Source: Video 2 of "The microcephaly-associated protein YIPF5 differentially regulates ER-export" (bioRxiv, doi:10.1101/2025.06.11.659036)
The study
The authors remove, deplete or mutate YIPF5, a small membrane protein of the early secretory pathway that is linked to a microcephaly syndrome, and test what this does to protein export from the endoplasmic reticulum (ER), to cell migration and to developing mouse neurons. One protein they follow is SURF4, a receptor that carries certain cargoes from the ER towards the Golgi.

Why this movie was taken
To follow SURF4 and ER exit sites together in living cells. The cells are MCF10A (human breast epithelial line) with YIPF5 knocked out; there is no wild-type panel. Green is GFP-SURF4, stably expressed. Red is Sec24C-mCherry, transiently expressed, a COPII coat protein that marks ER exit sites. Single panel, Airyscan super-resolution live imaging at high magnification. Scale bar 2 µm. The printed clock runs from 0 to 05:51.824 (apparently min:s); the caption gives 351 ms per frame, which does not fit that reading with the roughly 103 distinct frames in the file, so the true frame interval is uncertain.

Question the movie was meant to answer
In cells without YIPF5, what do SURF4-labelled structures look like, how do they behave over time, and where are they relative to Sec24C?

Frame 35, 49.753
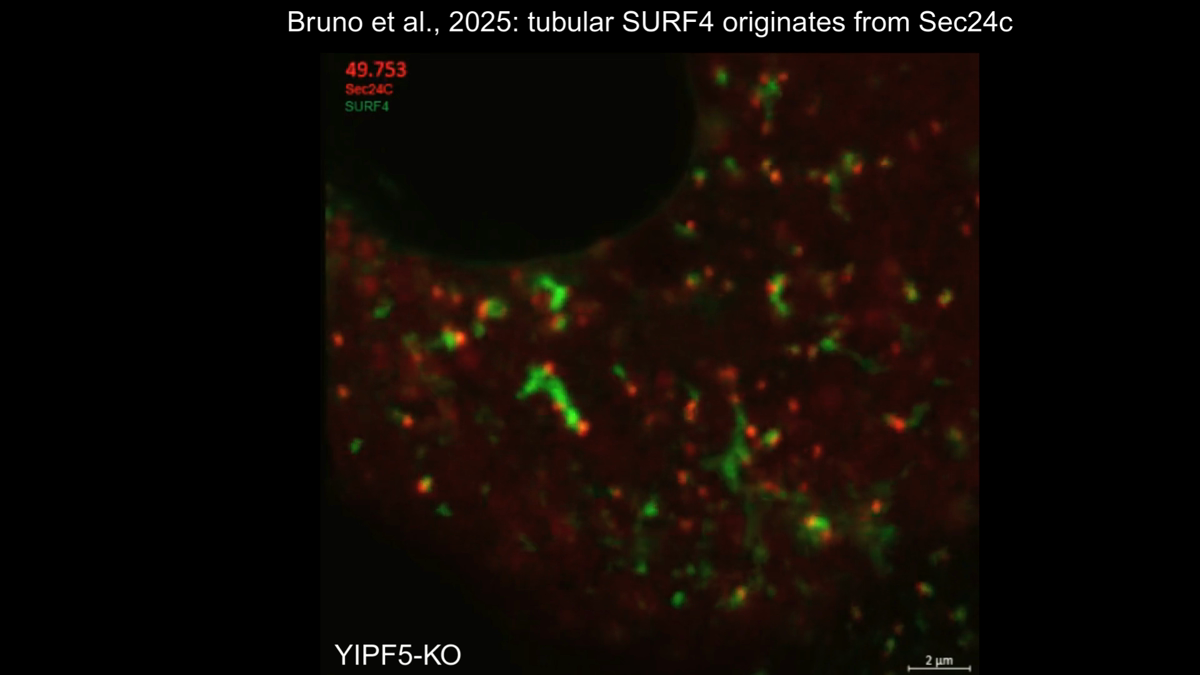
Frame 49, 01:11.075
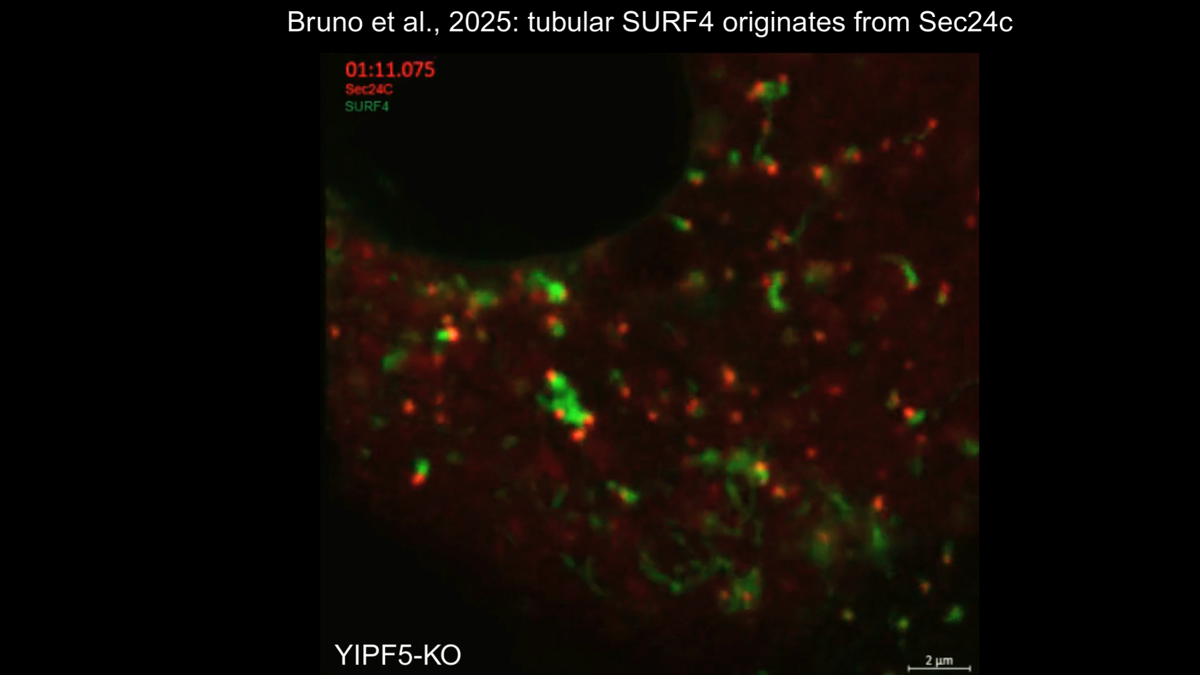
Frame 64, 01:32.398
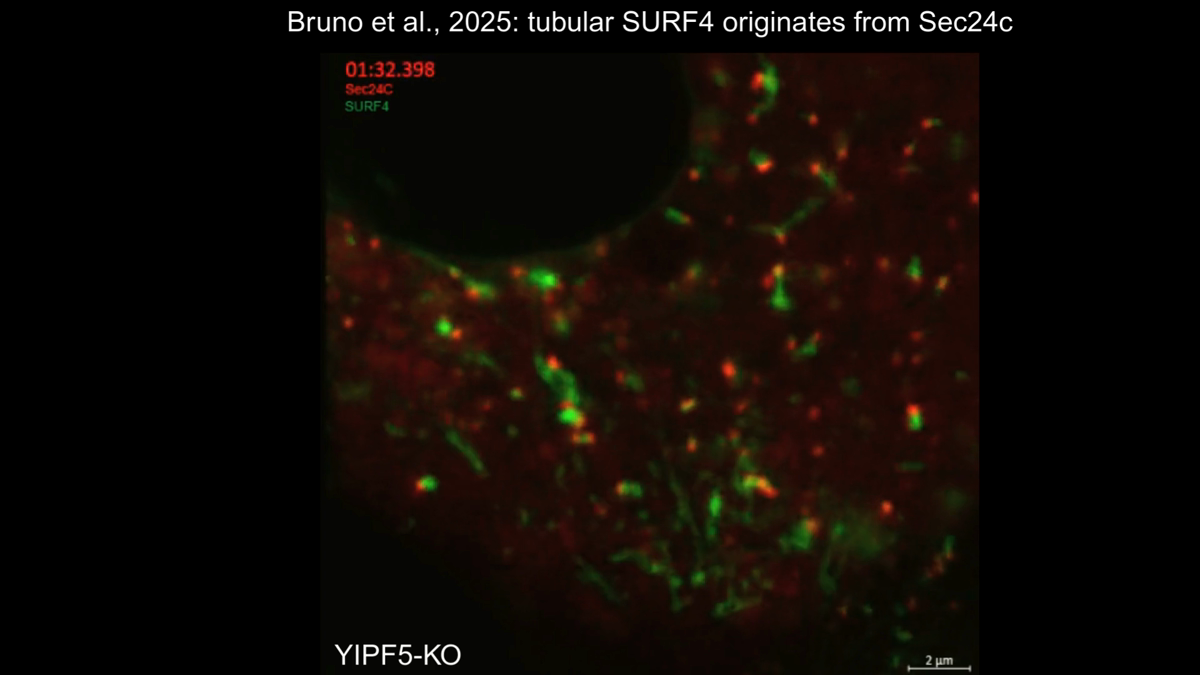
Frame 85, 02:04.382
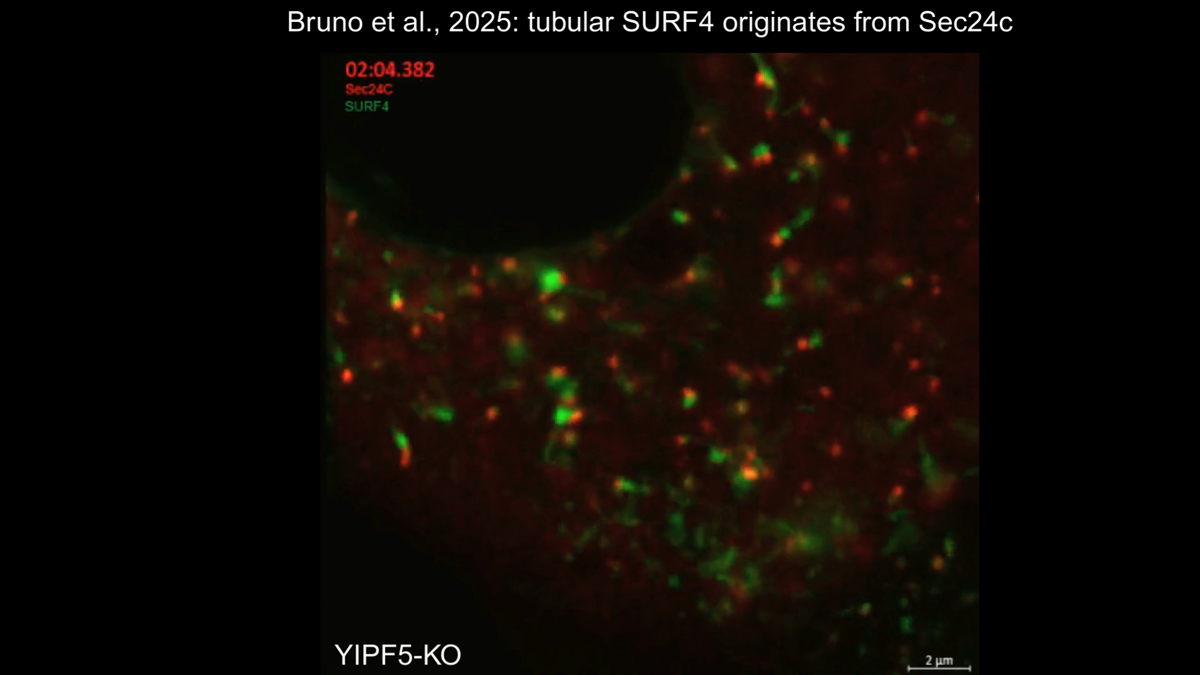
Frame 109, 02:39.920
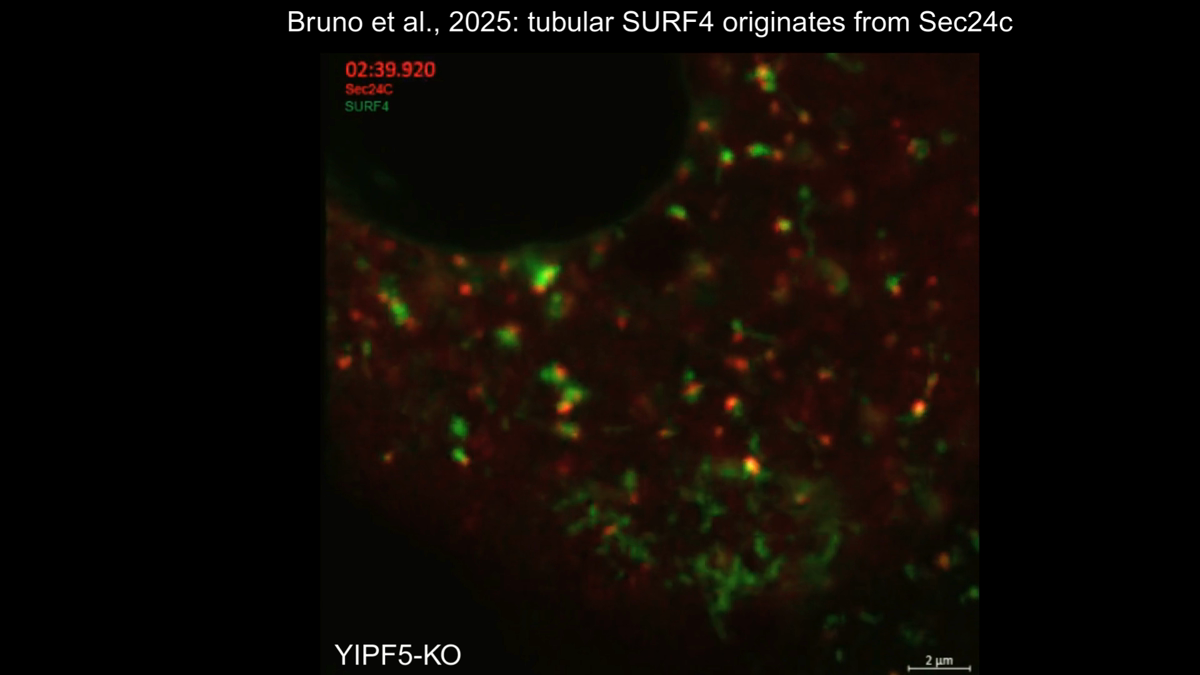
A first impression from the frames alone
One SURF4 body can be followed from dim and mixed with coat, to bright with a Sec24C cap, to bright with almost no coat. Seen: near one position, a small site has mixed SURF4 and Sec24C signal around frames 35-49 and is dim and hazy until about frame 123. By about frame 143 it is a sharp, bright SURF4 body with a Sec24C cap. Around frames 198-205 the SURF4 is drawn away from the coat, with a thin neck pointing at Sec24C in frame 205. The cap then fades (frames 211-217) and the body stays round and bright to frame 239. The notes reported only the loss of the cap; the stretched neck just before it is extra evidence. Inference: receptor membrane may accumulate beside a coated site, pull away and persist as a compartment independent of COPII. The early dim-to-bright part could be the site coming into focus. The late part is harder to explain that way because SURF4 stays sharp while Sec24C goes, although a cap above or below the body could still leave the plane.

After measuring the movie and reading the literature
One receptor body's coat cap fades, possibly from focus
In one cell without YIPF5, one SURF4 body was stretched almost 1 µm from its coat-protein cap on a thin neck, sprang back, and then showed little coat for ten images until a coat spot appeared beside it in two of the last three, so the movie does not show that it became free of the coat.

Limits first: this is one body in one cell, imaged in a single plane with overexpressed Sec24C. No z-stack, second coat marker or wild-type cell is available, so the cause of the cap loss is untested.

Cargo receptors such as SURF4 gather at ER exit sites, where COPII (here Sec24C) marks export. The first reader followed one SURF4 body under the nucleus of a YIPF5-knockout cell and suggested that it grew beside the coat, pulled away and lived on without COPII.

Much of the description holds. From about frame 111 one body can be followed to the end in small steps. It is hazy until about frame 135, then bright with a sharp cap. In frames 205-207, one repeated image, it lies 0.96 µm from its cap, and SURF4 signal about five times background bridges the gap. The cap then falls from about 150 to 32-50 units and is weak in ten of ten images from frame 212 to 233. Bleaching and whole-field defocus do not explain this.

The inference does not follow. In the next image the body is back at 0.64 µm beside a visible cap, so the neck records a stretch and recoil, not a completed separation. SURF4 itself halves at frame 214 during the fade, and the cap broadens at frames 216-224, as axial movement would give. Sec24C is beside the body again in two of the last three images. The early brightening is equally open to focus, because coat and receptor sharpen together.

Some measurements go against a focus explanation. SURF4 keeps its full peak for eight images while the cap is faint; the broadening is not sustained at frames 226-231; the returning spot is gone in the last image, and chance would produce such a pair at least 8% of the time. SURF4 blobs without nearby Sec24C are also not rare, about 15% of detections. I therefore put a tethered body whose cap left the section at about 55%, real temporary coat loss at 25%, and release at 10%.

Six of nine long tracks showed no cap loss; the others are this body and two on the juxtanuclear patch. The paper's other movies have no COPII marker.

The paper already states that SURF4 tubules leave after scission while COPII always stays at exit sites, and shows coat-negative tubules beside SEC31A. Westrate et al. (PMC7390636) showed uncoated carriers departing. What remains new is one stretch, recoil and cap fade. Fast two-colour z-stacks with endogenous coat would settle it.

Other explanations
1. Real but partial or temporary Sec24C loss at the site (about 25%). For: SURF4 stays bright for 8 images; bleaching and whole-field defocus excluded. Against: SURF4 dips with the fade at f214, and the cap broadens at f216-224.
2. Release of a COPII-free compartment after neck scission, the first reader's idea (about 10%). For: 1 stretched neck and a later round body; no cap in the last image; SURF4 blobs with no Sec24C within 20 px are not rare (15-16% of detections). Against: the body is back beside a visible cap in the next image, and Sec24C is at its edge at f236-238.
3. Object swap (about 5% after f111; more before). Against: steps <=11 px.
4. Channel timing, bleaching, display scaling or another cause (about 5%). Against: the neck is within the green channel itself; other puncta keep contrast.
Separate question, early brightening: SURF4 accumulation cannot be separated from focusing, since both channels sharpen together.

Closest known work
Nearest opened: PMC7390636 (Westrate 2020; opened at matched passages). Live imaging: COPII stays at ERES while cargo leaves in uncoated Rab1 carriers; Sec24D overlaps departing cargo by 1.2% (27 events). Same: receptor or cargo membrane with little COPII beside a COPII site. Differs: synchronised cargo, carriers truly leave, Sec24D at the site stays constant, YIPF5 present. Left as new: only one stretch-and-recoil and one cap fade with brief spot return, in one YIPF5-KO cell.
PMC13279273 (opened at matched passages; cryo-ET 2026): COPII vesicles, no collars or tunnels; raises ERGIC domains detaching from ERES as a hypothesis needing live imaging.
PMC10950332 (opened at matched passages; yeast): ERGIC approaches and contacts ERES ('hug-and-kiss'). Similar contact dynamics, different organism.
PMC8054201 (Shomron 2021, COPII collar): not in the open collection; known only from citations.
PMC6517409 (search opening only): subdomains within an ERES.

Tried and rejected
Linear unmixing oversubtracted red under bright green (dark holes), so the cap time course uses raw values with local background; cap widths come only from the unmixed fit, with some failed fits, and are weak evidence. Bleaching and whole-frame defocus do not explain the cap loss; repeated frames were removed. A search for similar cap loss in other bodies found it only on the juxtanuclear patch, where the 20 px search can pick up neighbours' caps. The f1-28 history was not used. One early run failed for memory.

